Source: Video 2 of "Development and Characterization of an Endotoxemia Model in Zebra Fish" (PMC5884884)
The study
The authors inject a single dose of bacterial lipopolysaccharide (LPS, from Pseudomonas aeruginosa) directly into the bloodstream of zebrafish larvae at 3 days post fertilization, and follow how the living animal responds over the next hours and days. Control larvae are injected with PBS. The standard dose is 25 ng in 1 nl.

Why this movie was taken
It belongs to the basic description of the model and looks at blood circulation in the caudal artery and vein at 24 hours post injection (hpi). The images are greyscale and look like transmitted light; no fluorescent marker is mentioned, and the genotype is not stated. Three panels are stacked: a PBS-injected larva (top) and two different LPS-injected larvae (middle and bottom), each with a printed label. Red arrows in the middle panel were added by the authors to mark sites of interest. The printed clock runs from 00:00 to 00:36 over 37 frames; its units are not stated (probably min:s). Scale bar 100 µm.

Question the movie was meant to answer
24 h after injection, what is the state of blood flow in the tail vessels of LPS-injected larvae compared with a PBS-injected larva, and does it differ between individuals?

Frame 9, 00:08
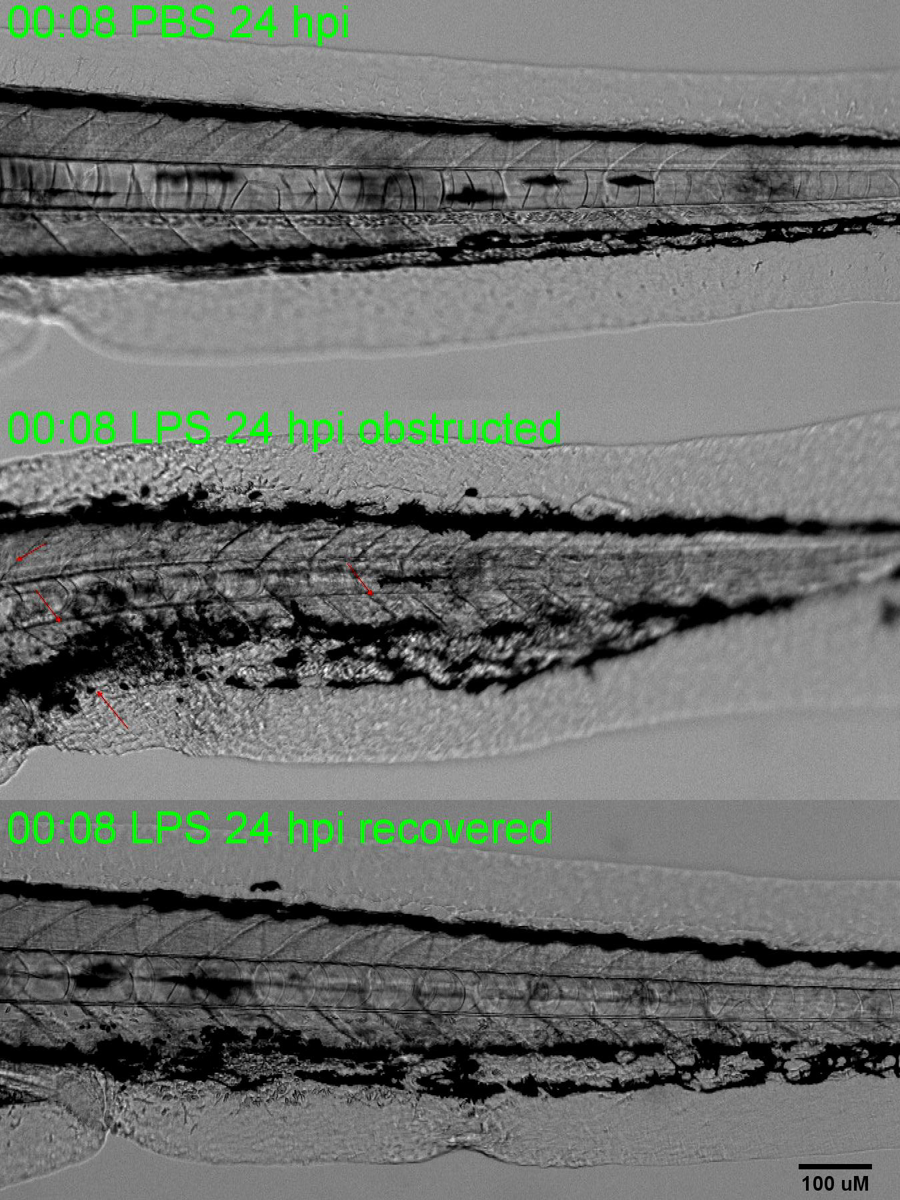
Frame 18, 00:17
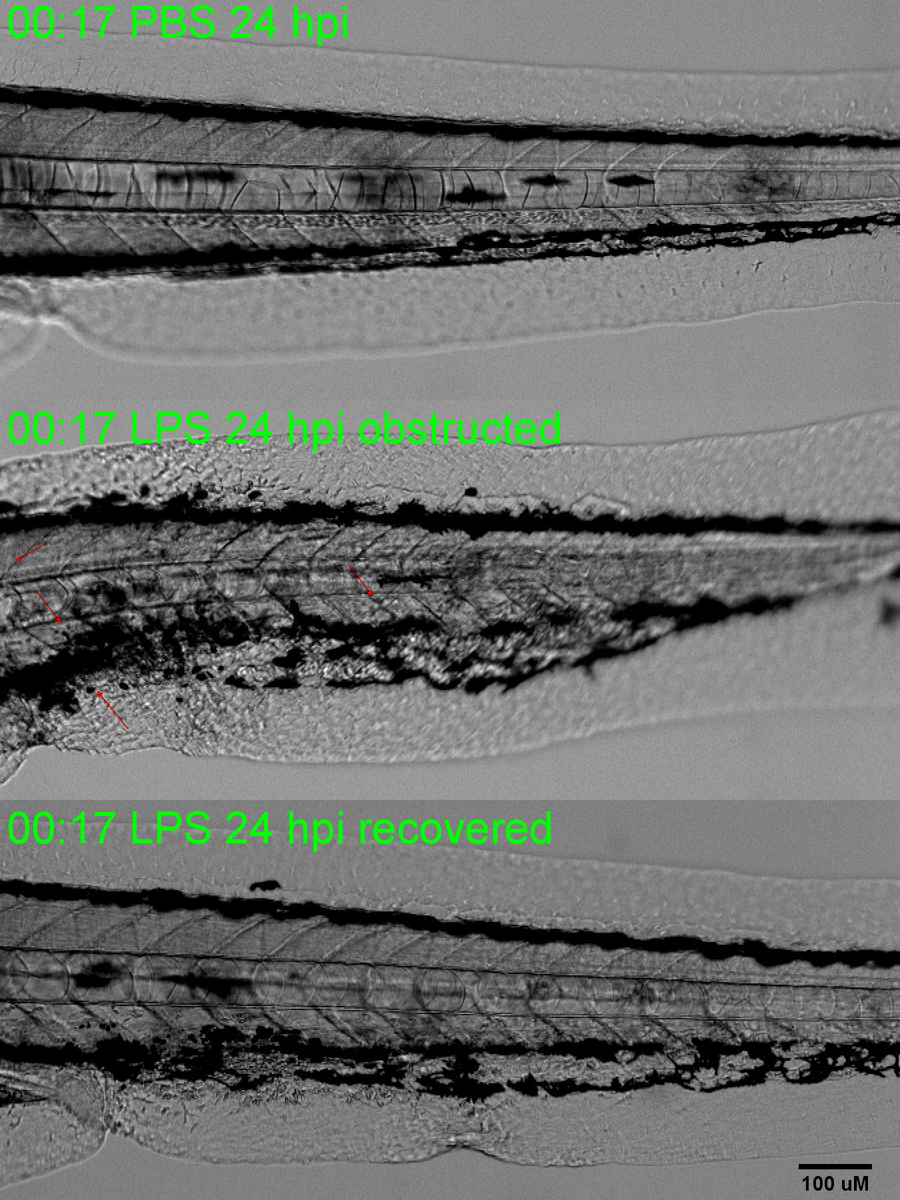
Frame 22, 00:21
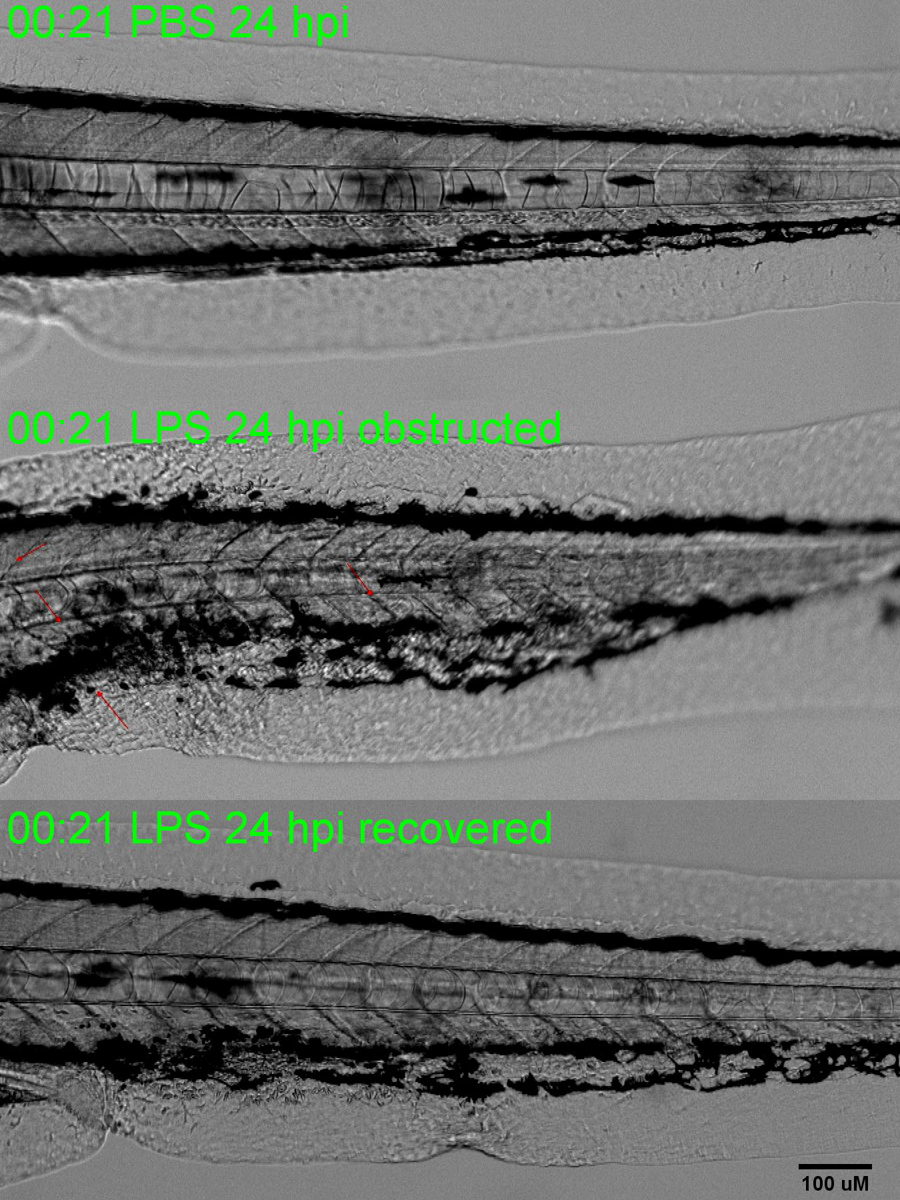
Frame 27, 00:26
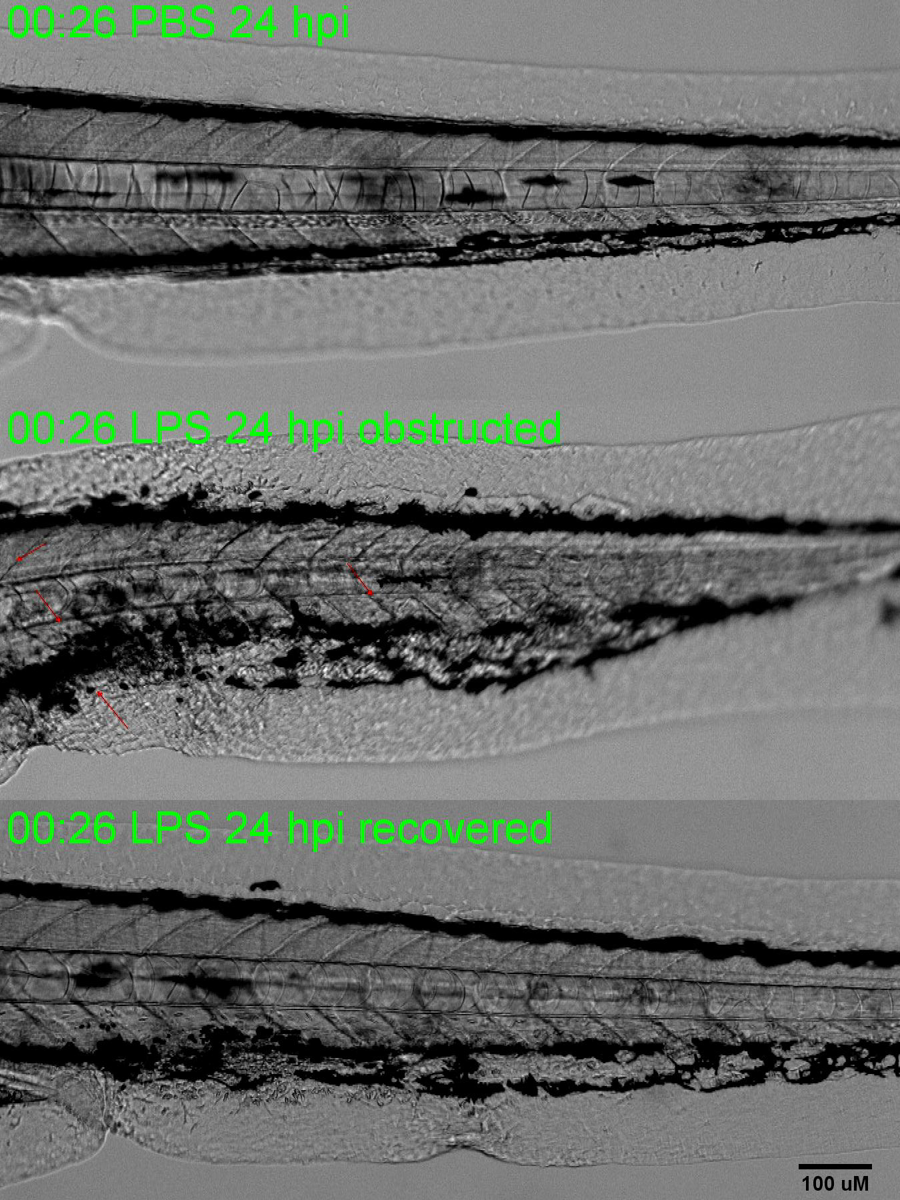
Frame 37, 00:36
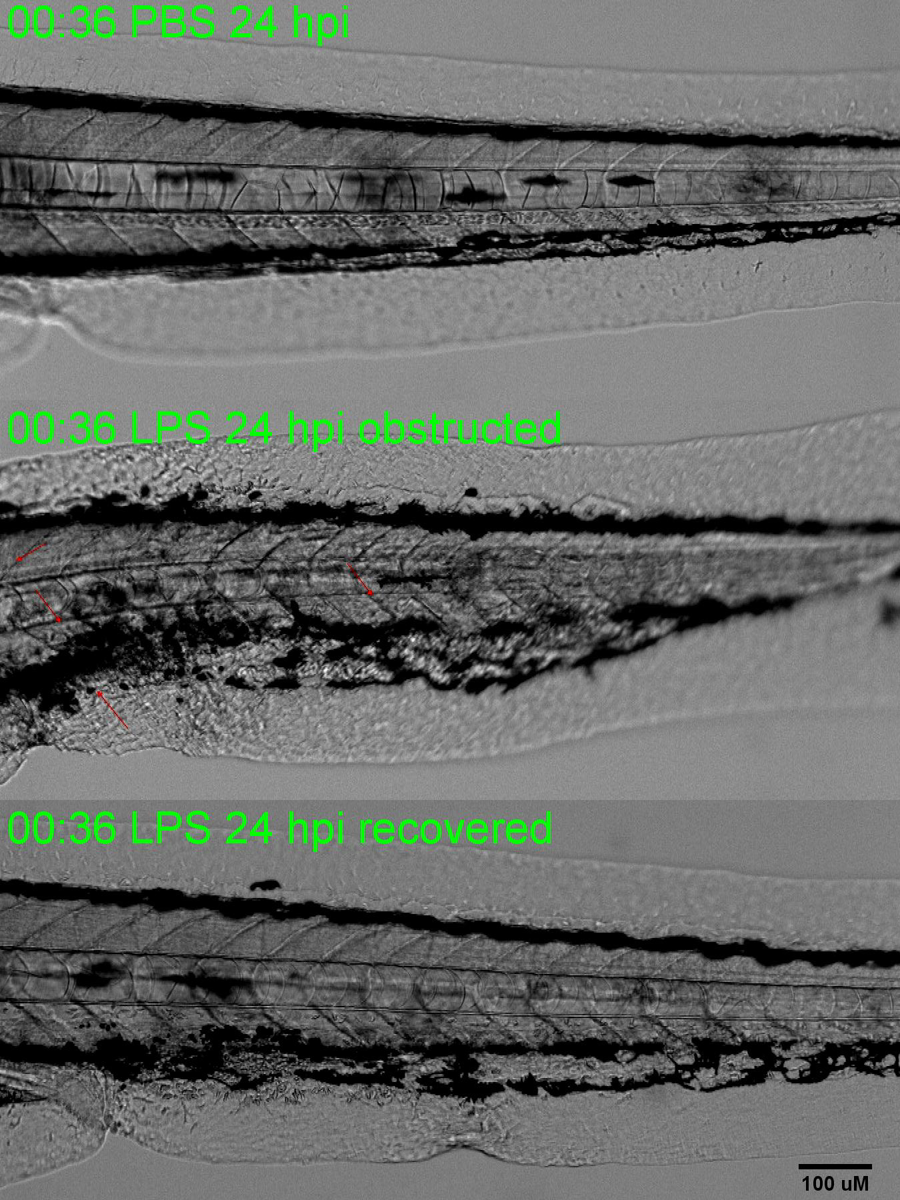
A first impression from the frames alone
A vent channel moves or stops according to the direction in which the trapped arterial column drifts. Seen: cells in this channel move, with one slackening near 00:10, while the arterial column drifts headward. The channel falls quiet around 00:18-00:21, just as the column stalls and turns tailward. It stays quiet during the tailward creep and stirs again when the column recoils headward in the last frames. The notes treat these as separate fates. Inference: both could belong to one hydraulic circuit, for example a shunt or venous outlet that carries blood only when pressure in the tail artery falls, or a loose plug that acts as a valve. The pattern rests on one stop and one weak restart, so chance or a plug that lodged and loosened independently remains possible.

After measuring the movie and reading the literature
Blocked tail artery shifts when side channel stalls
In one endotoxin-treated zebrafish larva, a side channel near the vent stopped carrying blood cells just as the trapped blood in the tail artery began to be pushed tailward, and cells moved in it again as that blood slipped back towards the head; this was seen once each way, so whether one causes the other is untested.

The middle panel shows one obstructed LPS larva whose tail artery holds a trapped column of blood that rocks with each pulse. The authors' ventral arrow points to a small channel near the vent.

The observation is confirmed, for one stop and one restart in this one animal. Channel motion is 2-3 times background early, slackens at frames 11-15, recovers, falls to still-tissue level at 21-35 and restarts modestly at 35-37 (z about 6 against 76 still patches). A dark spot, read as the last cell, slows over frames 18-22 and parks until about 27. Later quiet frames could hold cell-free plasma.

The column follows the stated pattern with one correction. It has no net tailward shift in 5 of 5 pulses with the channel running, shifts tailward in 4 of 4 with it quiet, and headward in the single restart pulse. But at frames 9-15 the channel runs while the column is almost stationary, so headward drift is not required. Both halves of the pulse differ: forward steps are larger and recoil smaller while the channel is quiet. Shifting the quiet block in time matches the net-drift contrast in 0, 0 and 1 of 35 cases, and the recoil contrast in 0, 4 and 2 of 35; a frame-level test was not significant (p 0.14).

My preferred reading, at about even odds, is a run-off channel upstream of a dead end: open, it takes blood and pressure away from the column; stalled, it leaves the column to be pushed tailward. This is untested. The junction is hidden by pigment and nothing was perturbed. One measurement went against the simple version: proximal artery flow does not follow the channel. It was moderate when the channel was busiest, fell gradually, and did not recover at restart. Another branch also changed. A shared change, for example in venous pressure, or coincidence therefore remains plausible. The 8 hpi movie has no such channel and cannot repeat the test; its arterial stub creeps tailward, as the column does in the quiet period.

The paper scores larvae only as normal or obstructed and labels the arrowed sites obstructed. The nearest paper I opened shows that zebrafish trunk vessels are coupled by pressure feedback and can be short-circuited by proximal by-passes; flow reversal after occluding one branch is known in simulation. What is left as new is one record of this arrangement after LPS. It suggests that a short clip may call an intermittently perfused vessel obstructed. Longer, faster filming with vessel and red-cell reporters in several larvae would decide it.

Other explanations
1. Common cause such as venous back-pressure, body tone or drive altering both (about 0.25, raised). For: proximal inflow is already declining and does not recover at restart; the branch at x 25 also fades at frames 31-34 and rises at 35-37 (r 0.57 with channel), and the left intersegmental vessel peaks at 28-33. Against: weaker drive alone predicts headward, not tailward, column motion; a venous pressure rise is not excluded.
2. Coincidence (about 0.22): one cell lodges and loosens while the column wanders. For: n = 1 stop, 1 restart; frame-level p 0.14; recoil test not extreme in 2 of 3 windows. Against: net drift beats 34-35 of 35 shifts.
3. Sampling artefact (about 0.03). For: about three frames per pulse. Against: standstills between proximal steps show resolved pulses; still patches flat. Read in seconds the clock would give about 20 beats/min, so it may be a frame counter; event order is unaffected.
4. 'Quiet' is plasma-only flow. Possible for frames 28-35; against it at 21-27, a dark cell parked.

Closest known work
Nearest opened: PMC5747476 (passages), zebrafish trunk network: cells in fine vessels exert pressure feedback on other branches, and proximal vessels or an aorta-vein shunt can short-circuit distal ones. Same: hydraulic coupling of by-pass and distal bed. Differs: model and untreated or mutant embryos, no stalling channel beside a trapped column.
PMC8421069 (passages): simulated capillary occlusion redistributes flow and reverses neighbours in mouse cortex. Same principle; other tissue, no pulse-by-pulse column motion.
PMC10721208 (passages): shunts in a zebrafish model make dead-flow zones; steady.
PMC6750893 (passages): occlusion redistributes cortical flow.
PMC10581236, PMC13681361 (abstract openings only): transient capillary stalls.
Left as new: a one-animal record, after LPS, of a channel stop and restart coinciding with reversals of a trapped tail-artery column. Ten searches returned no report of this.

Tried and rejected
Single-lag tracking drifted in poorly textured windows and was replaced by a multi-lag fit; x 225-262 unusable. My earlier claim that lost recoil is the clearest change is withdrawn: forward step and net drift separate the epochs at least as well. My earlier use of falling proximal flow as support is withdrawn: it does not follow the channel. The two-frame lag of channel behind velocity (r 0.82) is reported but not relied on, because of smoothing and the three-frame pulse. Strict 'channel runs only during headward drift' rejected: at frames 9-15 it runs with -0.1 and -0.3 px per pulse. Focus, brightness and drift rejected.

